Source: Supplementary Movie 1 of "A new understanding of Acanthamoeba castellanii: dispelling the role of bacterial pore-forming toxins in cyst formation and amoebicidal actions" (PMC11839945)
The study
The authors infect the free-living amoeba A. castellanii with many bacterial species, some of which make pore-forming toxins, and measure cyst formation, cell death, shape and movement. A. castellanii alternates between an active trophozoite and a dormant cyst.

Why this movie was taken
It is one of four matching movies, each with a different bacterium, used for single-cell tracking. Here A. castellanii (ATCC 30010) was infected with E. coli 536, a urinary tract isolate known to lyse mammalian cells with pore-forming toxins, at 200 bacteria per amoeba in a salt solution. Imaging is label-free holographic microscopy (HoloMonitor M4), with no stain. There is one panel, a tilted 3D view; colour and height give optical thickness, from red (thin, -2.4 µm) through black and grey to white (thick, 15.9 µm). Frames are 2 min apart for 3 h; the clock counts from the start of imaging, about 45-48 h after infection (the paper gives both). Scale bar 200 µm.

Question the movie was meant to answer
How do the amoebae move and what shapes do they have during co-culture with this bacterium?

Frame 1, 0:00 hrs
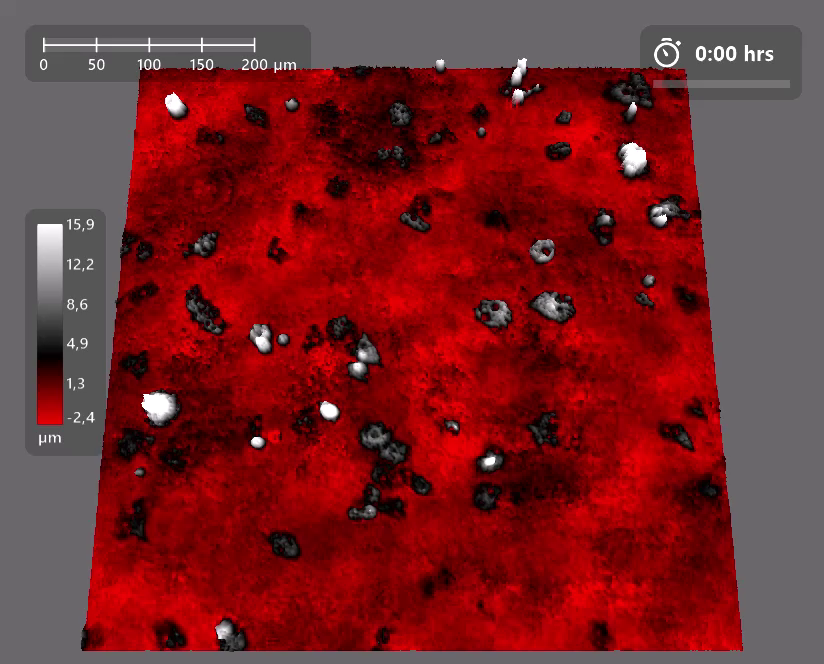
Two days into co-culture, the amoebae are a mixed population: most are flat and spread on the substrate, and a minority are compact and optically thick. A. castellanii trophozoites normally crawl by actin-driven protrusion, engulf bacteria by phagocytosis, and pump out excess water through a contractile vacuole. Under starvation or other stress they can round up and build a cellulose-containing double wall, becoming cysts. E. coli 536 is both potential prey and a threat, because pores in the amoeba's membrane could let in ions and water and disturb volume control and the cytoskeleton. Tracking asks whether amoebae kept with it still crawl and change shape.

Many amoebae have the irregular, low outlines of attached trophozoites. Several contain optically thin pits, and one in the upper half, right of centre, is almost a ring; these are probably watery contractile or food vacuoles, though toxin-induced vacuolation would look similar. The smooth, compact bodies could be cysts, temporarily rounded trophozoites or dying cells, and the largest thick masses may be clumps of several cells. Because the signal combines height with refractive index, thickness alone cannot separate these, and cyst walls and individual bacteria are not resolved. Movement will be the better test: a cyst should stay put, while a rounded trophozoite may spread again.

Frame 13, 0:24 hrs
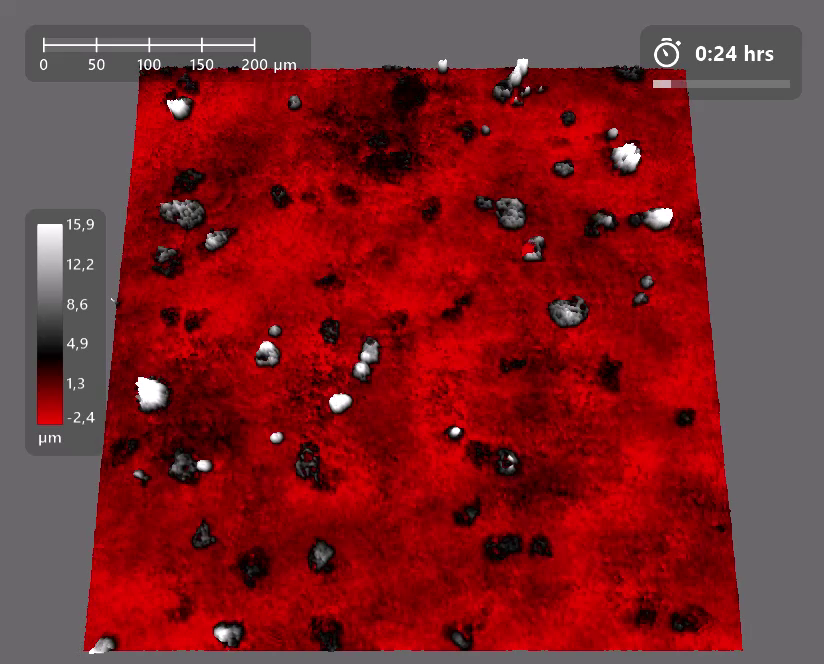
The flat amoebae are crawling vigorously, so after two days with E. coli 536 many trophozoites still have a working actin cytoskeleton and adhesion cycle. The loose group below mid-field breaks up as its members leave separately. A pitted trophozoite right of centre covers about 105 µm, 4-5 µm/min, passing close beside the ring-shaped cell at 0:14-0:18 and continuing beyond it, while its neighbour stretches out and shortens again with little net travel. Such remodelling argues against widespread loss of membrane integrity, though it does not show whether toxin is being made.

The compact bodies mostly hold position and none clearly spreads, which fits cysts but also dead or inactive cells. One small round body is displaced about 20 µm by 0:06 and more than 10 µm again between 0:20 and 0:24, both times beside a flat amoeba, so it was probably pushed or dragged. Displacement alone therefore does not rule out a cyst, as my earlier test implied. The ring-shaped cell barely travels and keeps a pit, but two-minute sampling cannot resolve contractile-vacuole cycling.

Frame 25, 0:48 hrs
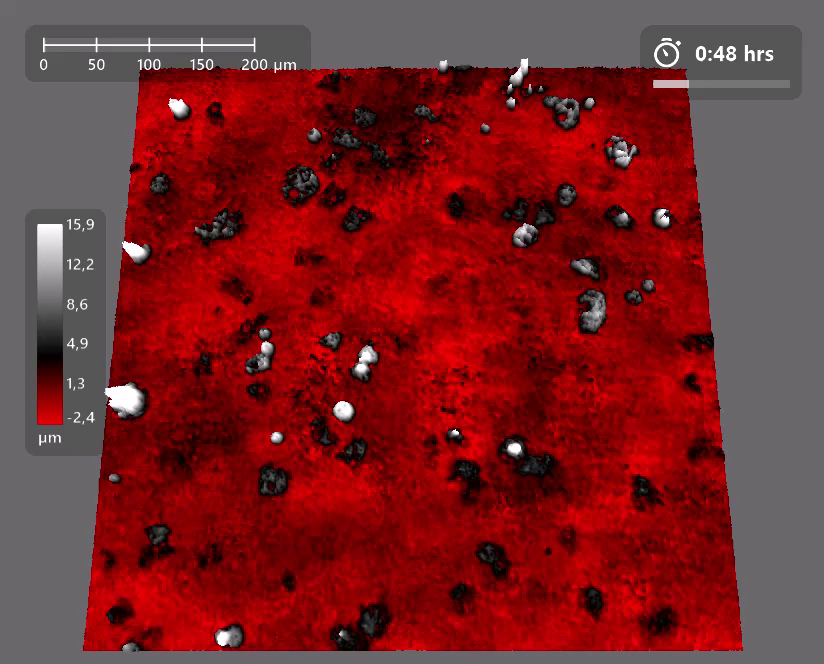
Trophozoites continue to crawl and also shift between spread and compact forms, so a thick profile is not necessarily a step into dormancy. The large, textured amoeba near the upper left travels roughly 120 µm in 24 min, about 5 µm/min, keeping a steady heading. Such persistent migration requires sustained actin protrusion at the front and detachment at the rear.

At the paired compact bodies, the upper, pitted cell draws in its margin and becomes round and thick between about 0:26 and 0:46. This is probably contraction with partial loss of adhesion, and too fast for building a cyst wall; in starved cultures cysts were seen from about 24 h after induction [PMC9283445]. Sudden height changes are different. An amoeba near the left edge reads low at 0:24 and 0:40-0:42 but tall in between and afterwards, and the compact lower-middle cell reads hollow at 0:32-0:34 and solid from 0:36 with the same outline. Phase error on steep cells explains these better than rounding, early encystment or injury.

Several small, smooth bodies hardly move even as crawlers pass, which still fits cysts or dead cells.

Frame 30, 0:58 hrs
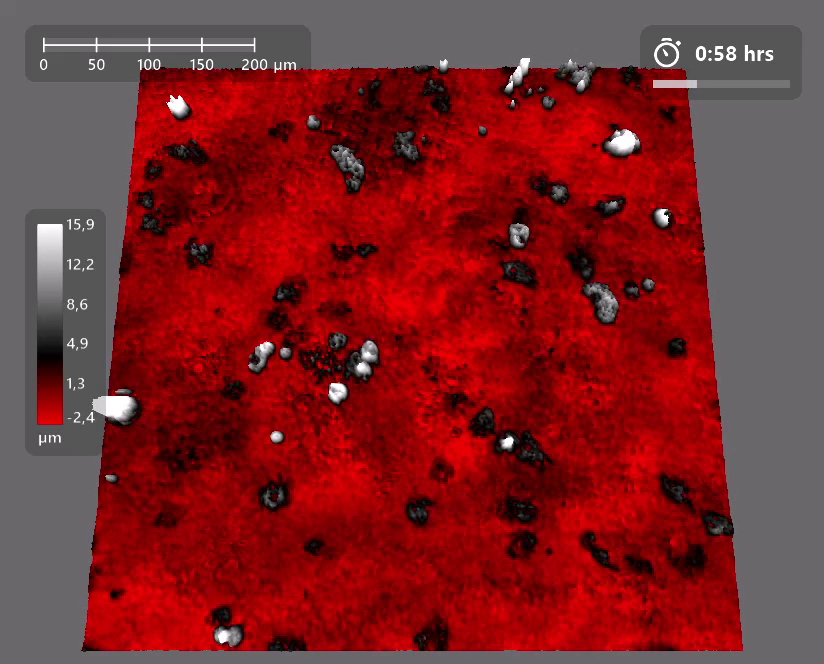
Spreading and crawling remain coupled in the active trophozoites, so adhesion and actin turnover still work in these cells. Right of centre, a thick amoeba spreads by 0:50, then crawls steadily for roughly 60-70 µm until it lies beside a compact neighbour at 0:58. The large pitted amoeba in the upper left changes from round to elongated as it advances, consistent with a polarized front and retracting rear.

Near mid-field, a flat trophozoite reaches a bright round body at 0:52, passes alongside it and arrives at the paired compact bodies by 0:56. The round body shifts about 20 µm during this encounter. It was probably carried or pushed, although weak motility is possible; no engulfment is visible. At the pair, the lower body stays put, but the upper one thins from its outer side at 0:56-0:58, as a rounded trophozoite beginning to spread would.

The compact cell in the lower middle reads low only at 0:54, then tall again, probably a phase-measurement error rather than a change in the cell.

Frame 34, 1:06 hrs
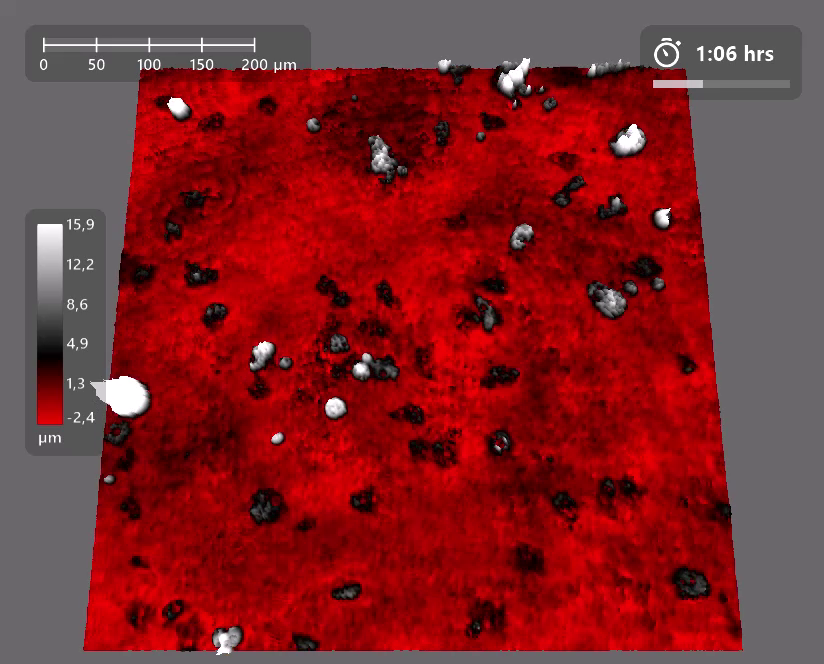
Trophozoites are still crawling fast, and some exceed my earlier figures. One flat amoeba leaves the compact cell in the lower middle, curves beneath it and away on the other side, covering roughly 90 µm in 8 min. Another moves off in a different direction at about half that speed. The loose cluster near mid-field also disperses. This range of speeds fits individual crawling rather than drift, with actin protrusion and adhesion release intact.

The large amoeba right of centre pauses beside its compact neighbours, broadening from a curved to an oval shape, so stopping here does not mean full rounding. The smooth round body below the cluster shifts about 20 µm between 1:00 and 1:04 as a flat cell passes, probably nudged. At the paired bodies, the upper one spreads into a flat, pitted trophozoite by 1:02 and swings off to the side, uncovering a smaller round body that stays on the lower one. The thick upper profile was therefore probably a trophozoite rounded up over that small body, and its rounding has reversed.

The lower-middle compact cell reads hollow at 1:06 without changing outline or position, which again suggests phase error rather than a new vacuole or lysis.

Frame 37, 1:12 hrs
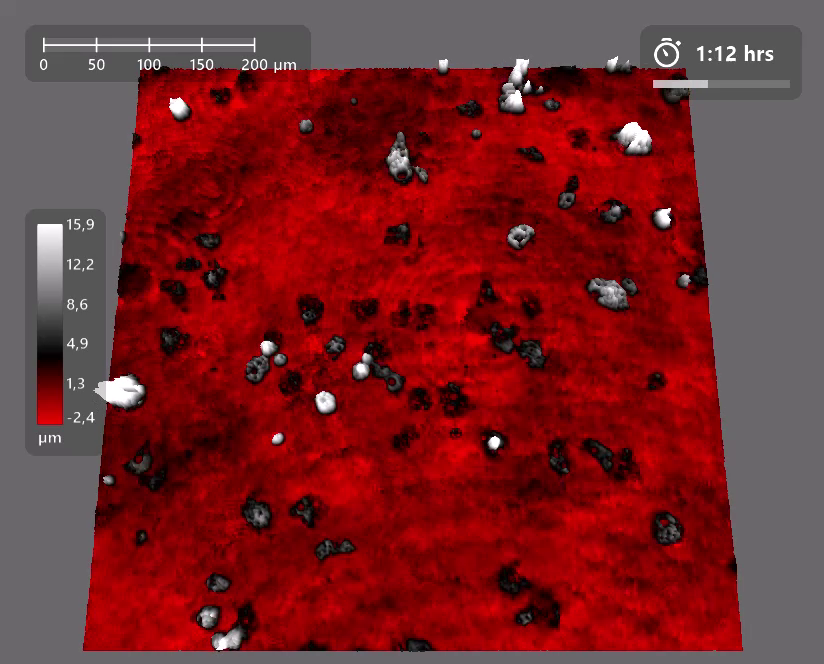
Active trophozoites keep touching compact, cyst-like bodies and then letting go, so the amoebae still control their adhesion in company with E. coli 536. Left of mid-field, what read as one thick mass resolves by 1:10 into a pitted, flat amoeba and a small round body that stays put; the mass was probably a crawler pressed against or over that body.

At the paired bodies, the pitted trophozoite stretches into a cell body with a narrow tail that still reaches the pair at 1:12. Its front has moved on while its rear is slow to detach. The compact body it uncovered is only about 11 µm across, against nearly 20 µm for the upper profile before it spread, so most of that thickness was the trophozoite itself.

The large pitted amoeba at lower right crawls steadily for at least 50 µm, about 8 µm/min, so pits do not mark immobile cells. Near the right edge, a small compact body shifts roughly 25 µm after 1:10 beside a flat amoeba, probably dragged.

The lower-middle cell reads solid again by 1:08, supporting phase error.

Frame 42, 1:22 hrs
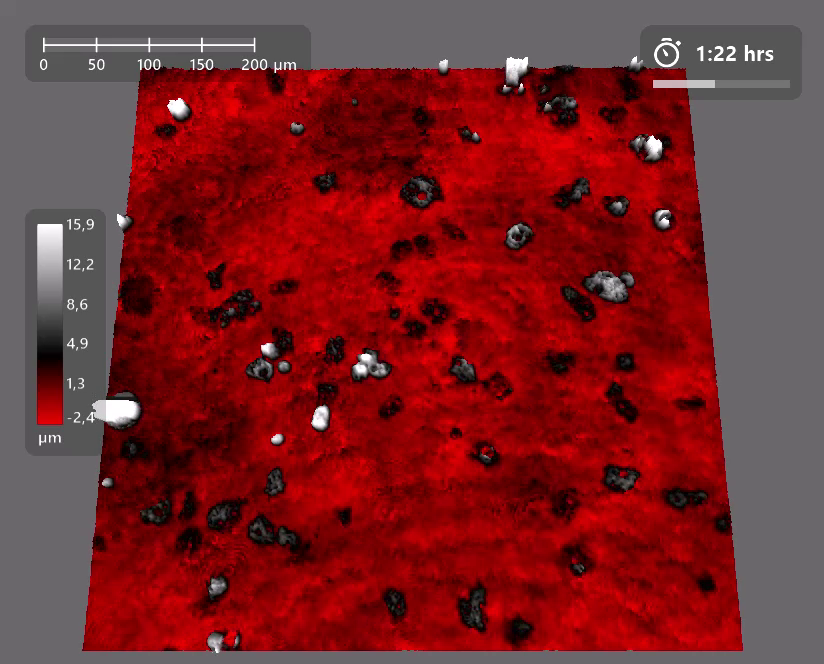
Trophozoites are still reshaping rapidly, and one contact I took for a release has reversed. At the paired compact bodies, the trailing trophozoite stays attached, shortens back by 1:18, and is tucked against the pair at 1:22. Its tail was probably a persistent adhesion against which the cell contracted, so I was premature to describe this as letting go; holding bacteria or debris is another guess.

The large amoeba in the upper field advances about 40 µm, turning from tall and tapered to broad at 1:16, then low and rounded with a wide central pit from 1:20. Spreading around a large vacuole could explain this, but its footprint does not clearly grow as its height falls, so phase error may contribute. The shape change alone is not evidence of swelling or lysis.

The bright body below the pair elongates and shifts about 15 µm beside a flat cell, making a rigid cyst less certain, though overlap is possible. The ring-shaped cell stays put.

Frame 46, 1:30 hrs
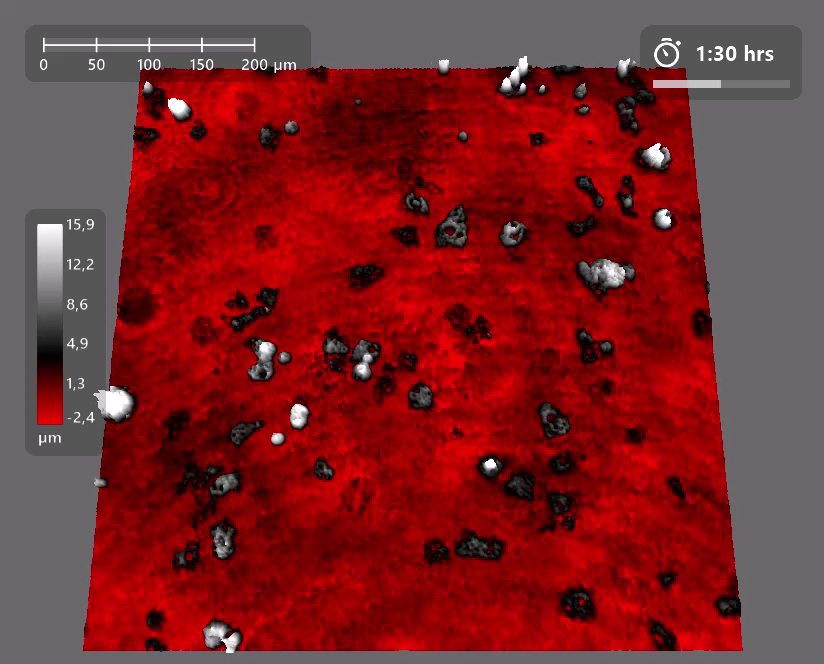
The trophozoites are still polarized and migrating, and one compact body now looks able to move by itself. The bright body below the pair keeps edging sideways, about 20 µm in 8 min, even after its flat neighbour has crawled off. The small round body beside it ends where it began, so drift is unlikely. Slow crawling by a rounded trophozoite now seems more likely than a dragged cyst, although hidden contact remains possible.

The large pitted amoeba at lower right covers roughly 85 µm on a curving path, keeping its pits. The upper-field amoeba also advances and becomes tapered again around its wide pit. Continued locomotion argues that its earlier low, rounded shape was not lysis.

At the pair, the tucked trophozoite separates by 1:28, so its attachment was reversible. The upper compact body then reads lower and pitted; it may be spreading, or an arriving flat cell may overlap it. The lower-middle cell reads tall again from 1:24, consistent with phase error, and creeps about 10 µm in the interval with no neighbour touching it, so it too may be a rounded trophozoite.

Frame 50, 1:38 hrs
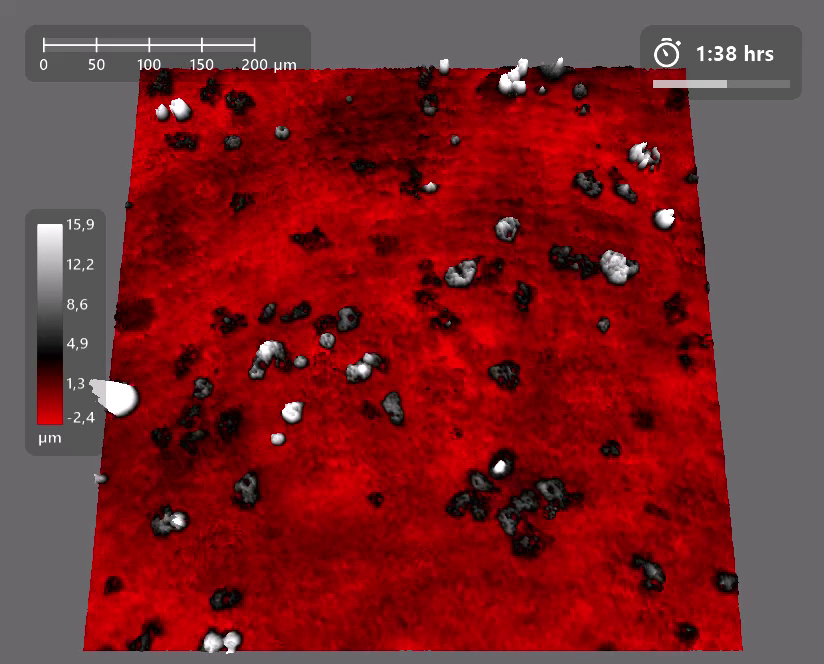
Several trophozoites converge just below the compact lower-middle cell, arriving separately and touching by 1:36; by 1:38 gaps are opening between some of them. A shared bacterial patch could attract them, but chance encounters would look the same. The compact cell shifts only about 10 µm and does not spread.

The large upper-field amoeba stretches to roughly 60 µm at 1:36, then shortens to about half that and thickens within 2 min. This fits extension followed by actomyosin contraction and rear release, although a low neighbour may add to the stretched outline. The pitted amoeba right of centre crawls on a steady heading for about 60 µm, 7-8 µm/min.

At the pair, the pitted cell moves off by 1:34 and leaves a small round body on top, so the upper profile was again a trophozoite lying over that body. The bright body below the pair becomes rounder, advances about 12 µm by 1:34 and turns part of the way back with no flat cell visibly attached. That fits slow crawling, though it ends less than 10 µm from where it began.

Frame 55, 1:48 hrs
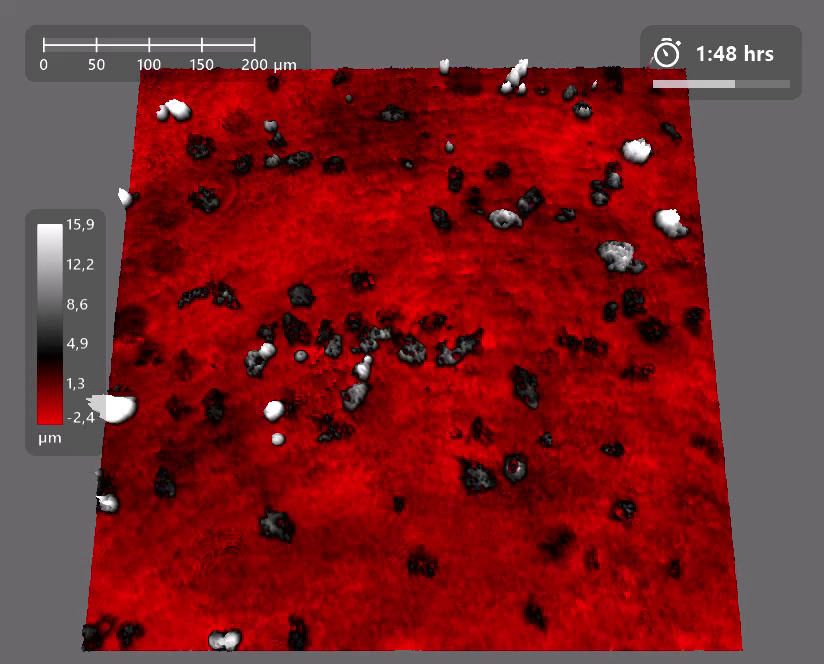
The trophozoites disperse and regroup within minutes, so the amoebae still control adhesion and polarity. The lower-middle gathering mostly breaks up by 1:44. This gives little support to a lasting bacterial attractant there, although depleted food is possible. One large pitted trophozoite lingers beside the compact cell, which reads hollow at 1:48; given its earlier reversals, I would not call that spreading or lysis.

The large upper-field amoeba broadens and crawls at least 60 µm by 1:46, keeping several pits, and meets another flat cell. A slower trophozoite approaches the pair from below at about 3-4 µm/min and stretches into contact by 1:48. Above the pair, a tall body separates by 1:46 and only flat, irregular cells remain there at 1:48; probably a trophozoite spread, though its identity is uncertain.

The bright body left of and below the pair shifts about 15 µm while its small round neighbour stays fixed. This again fits slow crawling, but a flat cell touches it at 1:44, so dragging remains possible.

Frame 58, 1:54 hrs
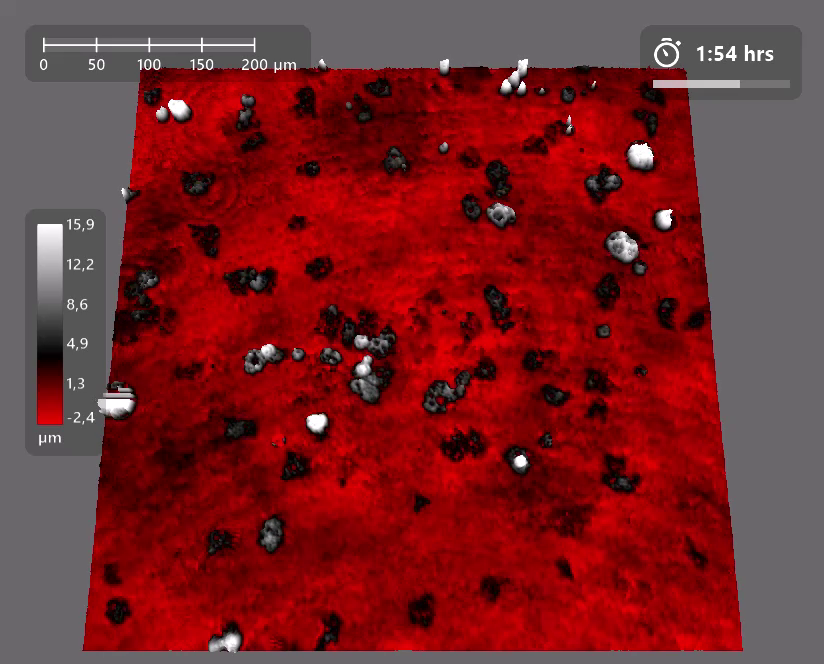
Both crawling and reshaping continue, and the strongest evidence yet for slow motility in a compact amoeba comes from the bright body left of and below the pair. It travels about 40 µm in 6 min in uneven steps and keeps moving to 1:54 with no carrier visibly attached. It was therefore probably a rounded trophozoite rather than a cyst, though a thin cell beneath it could be hidden.

Its small round neighbour stays put but loses almost all optical thickness at 1:52, as a flat amoeba passes alongside. The same body dropped out at 1:24, 1:36 and 1:40 and came back each time in place, so phase error is more likely than lysis or removal.

At the pair, the attached trophozoite swings from upright to crosswise, then broadens without leaving, so contact need not stop remodelling. A compact body is distinct above the pair again from 1:52, so my inference that it had spread was premature: it may have been obscured or have rounded again. The lower-middle cell reads tall again from 1:50, as expected of phase error.

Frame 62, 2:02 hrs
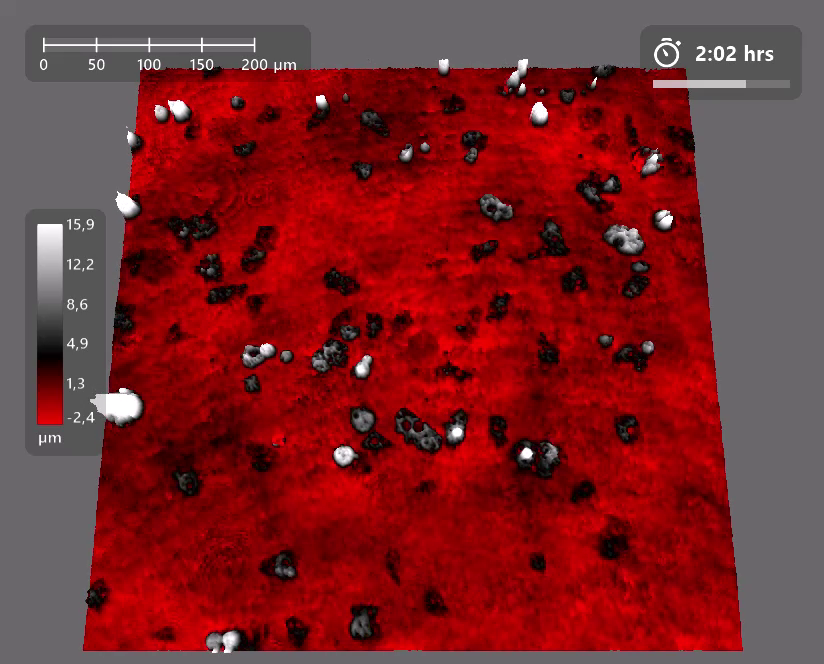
Attachment to the paired compact bodies again proves reversible. The trophozoite there lets go by 1:56, crawls clear and takes on a smooth, rounded outline with one pit, probably a vacuole. Other flat cells then bridge the pair and the compact body above it, but leave by 2:02. The pair stays put, as cysts would, while the upper body is no longer distinct, so its identity remains open.

The bright body left of and below the pair travels another 40 µm or so with no visible carrier for most of the way, strengthening the case for a motile, rounded trophozoite. Its small round neighbour has not regained height, but a faint trace stays in its place; after so many reversed dropouts, a longer phase error is likelier than lysis or removal.

Near the lower-middle cell, a flat amoeba gathers around a tall, round core by 1:56 and keeps it to 2:02. The core lies where a small compact body stood in the first hour and later left only a faint trace, so it is probably that anchored body with the amoeba contracted over it. The amoeba joins a chain of trophozoites at 2:00 that has separated by 2:02, so close contact here is brief.

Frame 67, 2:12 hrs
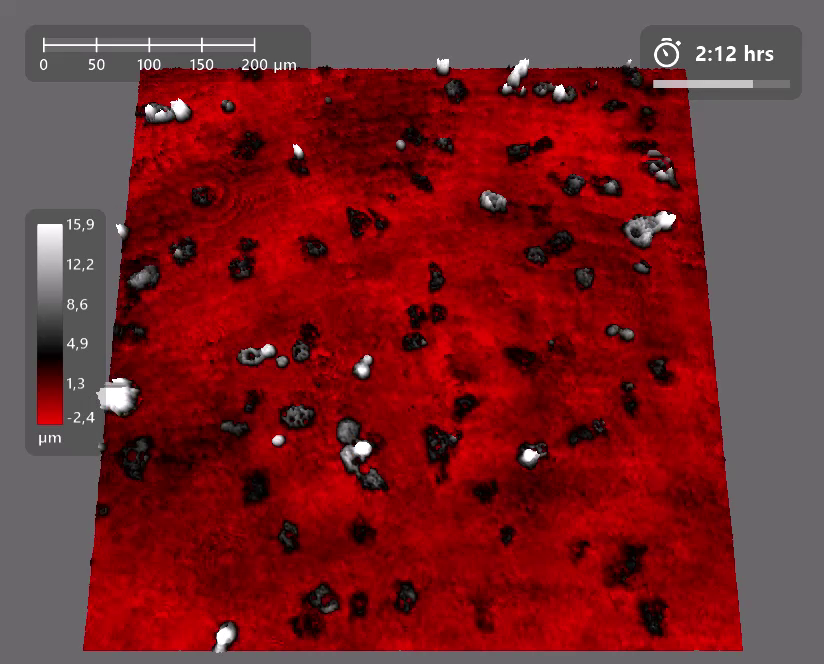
The compact body left of and below the pair has met two active trophozoites, and contact has not stopped any of them changing shape. It shifts roughly 20 µm, reads low within the group at 2:10 and tall again at 2:12. This is probably a phase jump, and its movement can no longer be called independent. The smooth trophozoite loses its pit by 2:08 as it elongates, then rounds again. Contractile-vacuole emptying is possible, but neither refilling nor discharge is resolved.

The small round neighbour regains its height in its original place at 2:12, as expected of a long phase error. Near the upper edge, a small tall body travels about 60 µm in 10 min just behind a small flat amoeba, on the same heading, the clearest case yet of dragging.

Near the pitted, ring-like cell left of the pair, which stays put, touching trophozoites separate by 2:08. One crawls about 60 µm, near 6 µm/min, while the other remains. The amoeba around the tall core slides away, while the core keeps its place to 2:10 and only then loses height. That favours an anchored body with a phase dropout over a contracted crawler.

